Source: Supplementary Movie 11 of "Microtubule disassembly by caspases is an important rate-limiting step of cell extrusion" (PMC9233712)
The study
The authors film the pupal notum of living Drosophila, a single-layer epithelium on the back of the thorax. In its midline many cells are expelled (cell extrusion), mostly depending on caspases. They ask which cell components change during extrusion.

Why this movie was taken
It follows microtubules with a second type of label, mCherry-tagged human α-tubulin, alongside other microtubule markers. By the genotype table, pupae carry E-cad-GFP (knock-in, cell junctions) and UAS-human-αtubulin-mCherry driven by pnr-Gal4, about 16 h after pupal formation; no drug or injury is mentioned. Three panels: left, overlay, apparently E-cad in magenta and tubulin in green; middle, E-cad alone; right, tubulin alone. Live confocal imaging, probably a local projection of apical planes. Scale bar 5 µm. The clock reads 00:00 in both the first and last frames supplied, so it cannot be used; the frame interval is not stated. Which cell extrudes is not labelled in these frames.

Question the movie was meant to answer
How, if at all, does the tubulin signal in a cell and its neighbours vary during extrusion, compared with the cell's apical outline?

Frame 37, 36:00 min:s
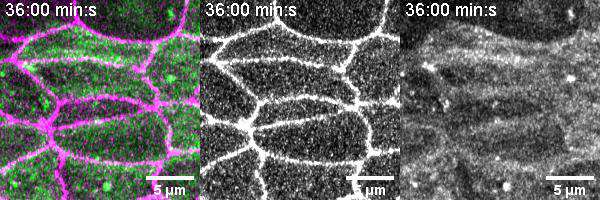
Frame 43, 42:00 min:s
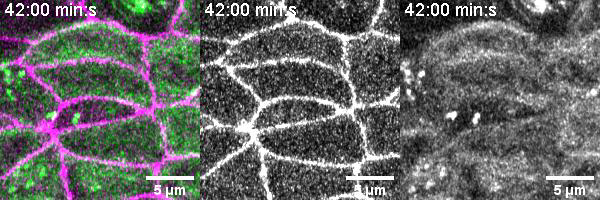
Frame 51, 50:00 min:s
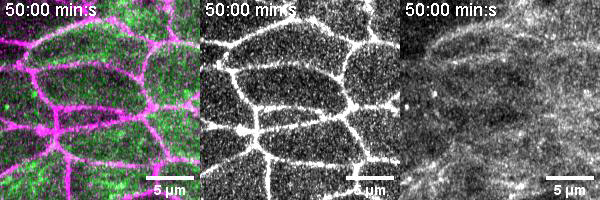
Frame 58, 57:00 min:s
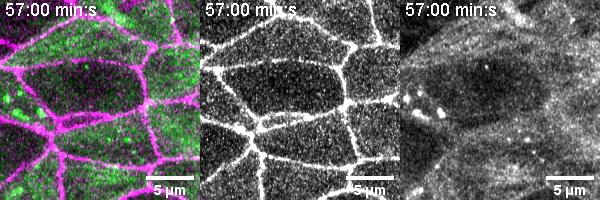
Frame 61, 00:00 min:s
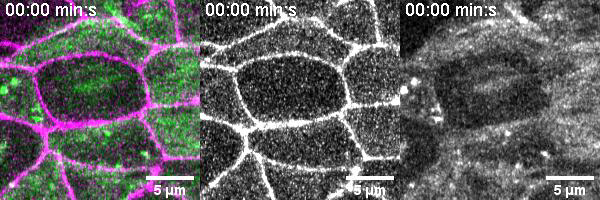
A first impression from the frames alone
A direct neighbour enters mitosis as the extruding cell finishes closing. Frames: this cell darkens from about 49:00, widens, shows a round void at 55:00-56:00, and has central spindle-like streaks by the last frame, while the slit beside it closes at 58:00-59:00. Its area gain exceeds the area lost by the extruding cell over the same minutes. Inference: loss of the neighbour, or the stretch it causes, may favour mitotic entry, or the rounding neighbour may help squeeze the slit shut. Closure began before the widening, so rounding cannot have started it. Coincidence is possible in a tissue that is dividing nearby.

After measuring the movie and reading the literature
Dividing cell next to a dying cell
In 1 of 3 filmed extrusions a cell touching the dying cell rounds up for division, but cells not touching it divide in 2 of the 3 films and closure is no faster for it, so chance in a dividing tissue is the simplest explanation.

First, what could not be shown. A link between extrusion and a neighbour's mitosis needs rates over many extrusions. My attempt on Movie 17 failed validation, and no mitosis block exists here. The one test I could run, closure with and without a mitotic neighbour, went against a link.

What is seen, in one event. In the pupal notum midline a cell shrinks to a slit and vanishes while the cell along its upper long side rounds up. The dying cell holds about 23 um2 until frame 41 and is gone by frame 60; the neighbour holds about 45 um2 until frame 49, then reaches 71 um2, axis ratio 0.33 to 0.63. A round void at frames 56-57 fills, and spindle-like streaks lie centrally at frame 61. Nuclear rise, envelope breakdown and spindle assembly fit this (inference; no DNA marker, and the movie stops before division). Cytoplasmic E-cad-GFP falls with tubulin, so the darkening is not microtubule loss alone.

Cause is untested, and the signs point to coincidence. A direct neighbour rounds in 1 of 3 extrusions examined; Movies 9 and 1 show none. Cells not touching the dying cell look mitotic in 2 of 3 fields: the top-right cell here, which darkens before closure begins, and a second-row cell in Movie 1. Two more possible mitoses, a lower-left cell here and one in the wider Fig S3h crop, are not proven; the lower-left one lies close to the dying cell's end and could count either way.

Does rounding push the slit shut? Marker segmentation suggested closure doubled in speed, and the border on the mitotic side moved about 2 um while the opposite one stayed still. A second method gave -0.63±0.26 then -0.88±0.09 um2/min, no clear change; Movie 9 closes faster, at -1.64, and Movie 1 speeds up, both without such a neighbour. Late acceleration is therefore ordinary, and the paper reports a late actomyosin cable. The one-sided border movement remains but may be mere filling of space.

Does loss trigger mitosis? The order fits, closure about 8 min earlier, but there was no stretch beyond the earlier baseline. Tension-released G2 cells in MDCK take 1-2 h (PMC7617330).

The paper pictures the event in Supplementary Fig 3h without comment; its mitosis remarks concern colcemid and a stage with many divisions (Fig 6). Nothing new is shown. A proper test would use annotated notum movies such as DeXtrusion's 6700 extrusions and 3021 divisions.

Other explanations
(1) M's rounding speeds or helps the last phase of closure: about 10%. For: watershed slope doubles when M widens; border movement is one-sided. Against: the second method gives no clear acceleration (-0.63±0.26 to -0.88±0.09), Movie 9 closes faster, -1.64±0.07 um2/min, without a mitotic neighbour, and Movie 1 accelerates from -0.15±0.05 to -0.47±0.04 without one. The published average (24 cells) also contracts faster after onset, and the paper puts an actomyosin cable in the last 10 min. M may simply fill vacated space. (2) Loss of X or stretch triggers M's mitosis: about 7%. For: order of events; G2-held MDCK cells divide on raised tension. Against: that takes 1-2 h in MDCK, here about 8 min; M's tubulin decline is fitted as early as frame 42, about when closure begins; M's area shows no clear rise before frame 49 (0.59±0.27 um2/min over frames 41-48 but only back to its earlier baseline); 0 of 2 other extrusions repeat it. (3) M widens by stretch alone, no mitosis: <3%, against void, rounding and streaks. (4) Artefact of focus or projection for the whole event: <3%; but the darkening in both channels is partly nuclear exclusion or a depth change.

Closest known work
PMC9233712 (source, opened): pictures this event in Fig S3h without comment. PMC7617330 (opened, nearest on mechanism): dense MDCK cells held in G2 enter mitosis 1-2 h after wounding or stretch through E-cadherin tension and Wee1 loss; same idea, but culture, wounding, slower, and not a single extrusion. PMC10323232 (DeXtrusion, passages opened): same lab and tissue, 6700 extrusions and 3021 divisions annotated, so the link could be tested; no extrusion-division correlation in the passages found. Abstract openings only: PMC11578469 (apoptotic vesicles drive compensatory proliferation, zebrafish), PMC12571905 (stretch promotes division, crowding extrusion), PMC7132200 (mitotic rounding with E-cad downregulation, Drosophila). Left as new: nothing shown; only an untested minute-scale link in the notum.

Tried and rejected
Population test in Movie 17: 262 authors' extrusion dots found; mitosis proxy by enlarged round cells returned nothing once, then 1320 events whose montage did not show convincing mitoses and included off-tissue hits; no association computed, no negative claimed. Movie 21 drifts and darkens. Closure speed as evidence for a mechanical push: rejected after; raw slopes in a check for the main movie and Movie 1 are corrupted by frames where the flood leaked or jumped to a neighbour, removed by hand in a check, which is a weakness. Cell B sometimes merges with the cell below in the watershed. Edge-touching cells (top right, lower left) were judged by intensity and appearance only. My first draft gave the mechanical rival 30% and the novel case 15%; both are lowered by a check.

